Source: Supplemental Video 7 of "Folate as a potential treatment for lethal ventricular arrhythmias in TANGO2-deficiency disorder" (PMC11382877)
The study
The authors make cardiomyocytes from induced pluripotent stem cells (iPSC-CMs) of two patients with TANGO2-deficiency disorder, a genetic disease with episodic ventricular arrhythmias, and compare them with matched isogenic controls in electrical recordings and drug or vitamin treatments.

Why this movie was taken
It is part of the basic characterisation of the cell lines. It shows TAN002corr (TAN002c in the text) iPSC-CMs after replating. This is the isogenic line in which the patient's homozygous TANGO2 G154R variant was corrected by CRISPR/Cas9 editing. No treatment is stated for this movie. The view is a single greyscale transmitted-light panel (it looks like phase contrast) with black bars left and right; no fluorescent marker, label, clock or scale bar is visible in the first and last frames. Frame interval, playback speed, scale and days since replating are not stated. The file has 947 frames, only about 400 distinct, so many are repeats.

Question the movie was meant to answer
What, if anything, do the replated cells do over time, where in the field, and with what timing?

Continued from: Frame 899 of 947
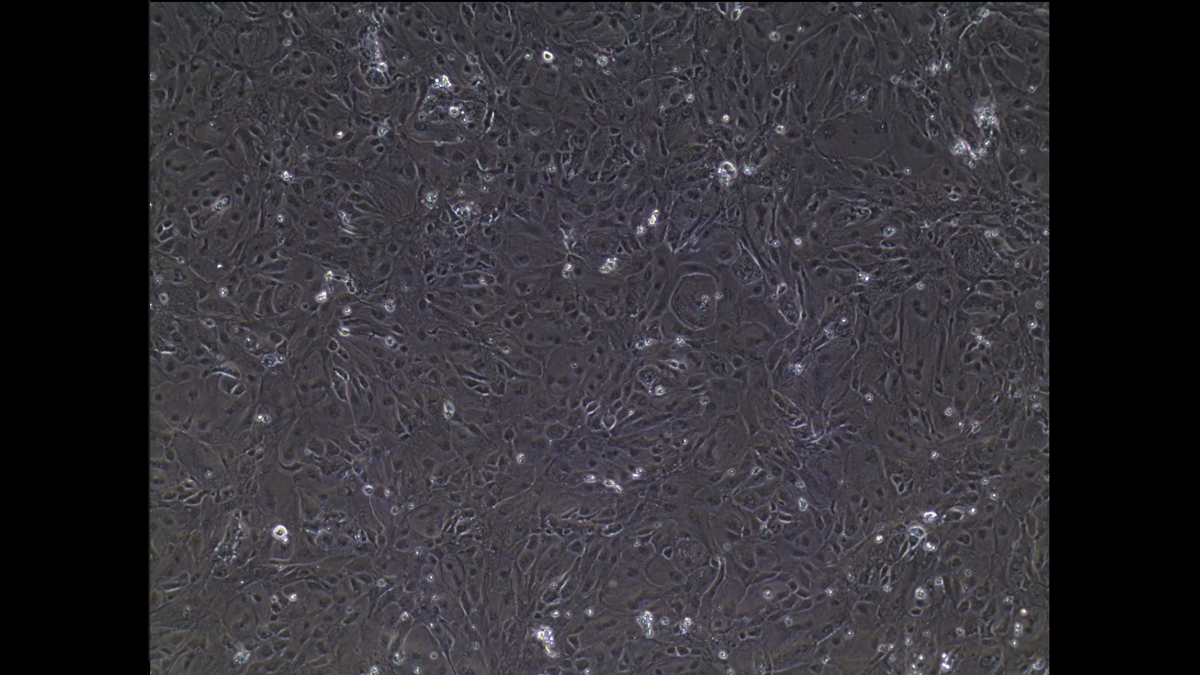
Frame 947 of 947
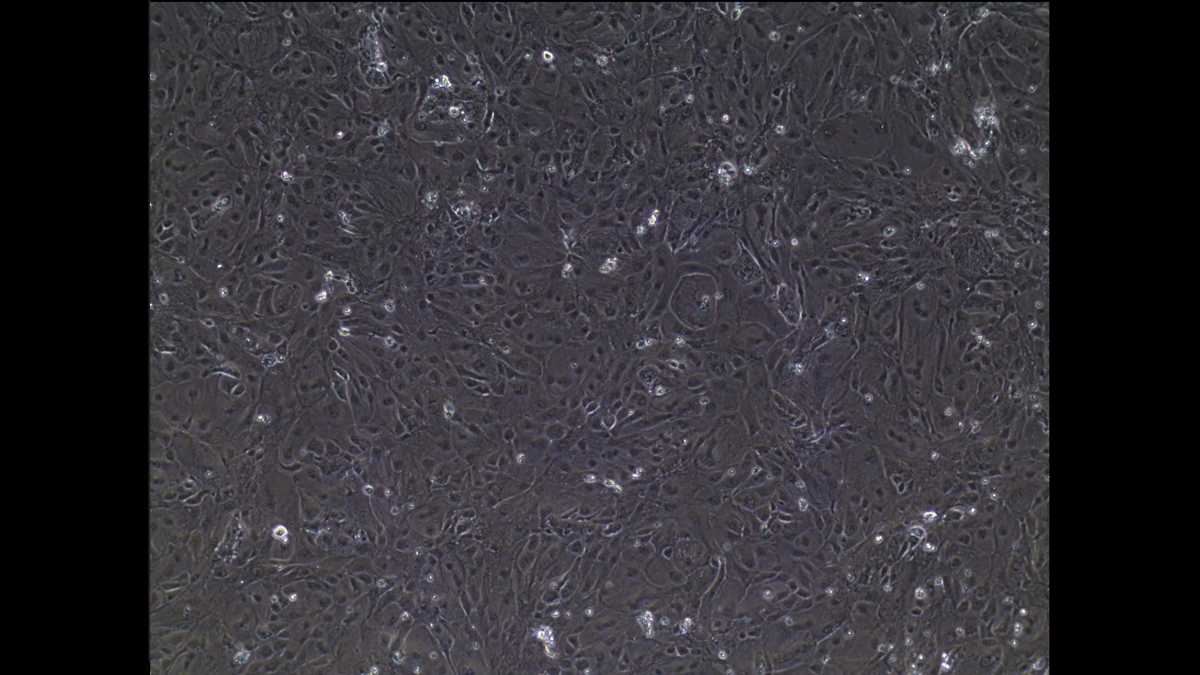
The corrected cardiomyocytes relax from the fifth beat, and the movie ends before they are fully at rest. About a third of the peak displacement remains at the start, a fifth near frame 931 and about a tenth in the last frame. The cells beside the fan return gradually, and the elongated cells beside the cluster of rounded bodies settle back from their overshoot. The hooked rim's slow changes here are not a separate beat.

Over the whole movie, the cells contract five times, about every 192 to 196 frames. Each beat rises in about 18 frames, takes about 70 or more to relax and is followed by a long rest. Most of the field joins, but movement is only a few hundredths of a cell width at most in nearly all cells, as expected for flat cells on a rigid dish.

The corrected line therefore forms a coupled, regularly beating sheet. The pacemaking site is not resolved and, without a known frame interval, the rate in beats per minute is not either.

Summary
Cardiomyocytes beat when an action potential lets calcium in, more calcium leaves the sarcoplasmic reticulum, and myosin shortens the sarcomeres. Gap junctions spread the signal, and calcium removal lets the cells relax. Here the corrected cells form a nearly confluent sheet that contracts five times, with beats starting near frames 91, 283, 475, 671 and 865.

Each beat rises to its peak in about 18 frames, loses half its displacement by about 36 frames after onset, and is mostly relaxed 70 to 90 frames after onset. A still pause follows. Movement is small: typically one or two hundredths of a cell width, and about a twentieth in the strongest group. The same cells move in the same directions each time and return to the same resting shape, without visible cell loss from the sheet. A rounded body, probably debris or a dead cell, meanwhile drifts slowly over the sheet.

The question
The movie answers most of it. The replated cells beat spontaneously and regularly, at intervals of 192 to 196 frames, with no extra or missed beat visible. All regions join each beat within a few frames, so one rhythm drives the field and coupling is probably good. The strongest movement is beside the fan and in elongated cells by a cluster of rounded bodies near the sheet's edge; the ringed cell and the hooked border barely move. Changes of sharpness alone do not explain the beats: compression refreshes come every 180 frames, on a different schedule, and do not displace cells.

Three things are not answered. The frame interval is unstated, so the rate is not known (if the file plays in real time, about 9 beats per minute at 30 frames per second or 19 at 60). The origin cannot be placed, because the side that appears to start first also leads in the patient-line recording and may be favoured by the camera or compression. Calcium and voltage are inferred, not measured.

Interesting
1. Regions relax at different times. Elongated cells beside the cluster of rounded bodies spring back early and overshoot, while cells beside the fan are still pulled in (frames 113 to 163, and again at 893 to 931). I am fairly sure of the movement. The cause could be faster calcium removal or stretch by neighbours. Test with calcium imaging and motion tracking together at a known frame rate.

2. In the replated patient-line (TAN002) movie, beats come about every 150 frames, against about 193 here. Both are regular. If the two files play at the same speed, the corrected sheet beats more slowly, but one field of each cannot show an effect of the variant; density, temperature and days since replating could differ. Test with timed recordings of several matched wells.

3. Large spread cells, including the ringed one, barely move while narrow cells around them shorten. They could be stromal cells, or cardiomyocytes held by balanced pulls. Confidence in the stillness is good, in the cause low. Test with troponin T, vimentin and nuclear staining of the same field, plus traction-force microscopy.

4. One rounded body drifts one way throughout, about six body widths, without returning with the beats. It is probably a dead cell or debris; a crawling cell is less likely. Test with a viability dye and a medium change.

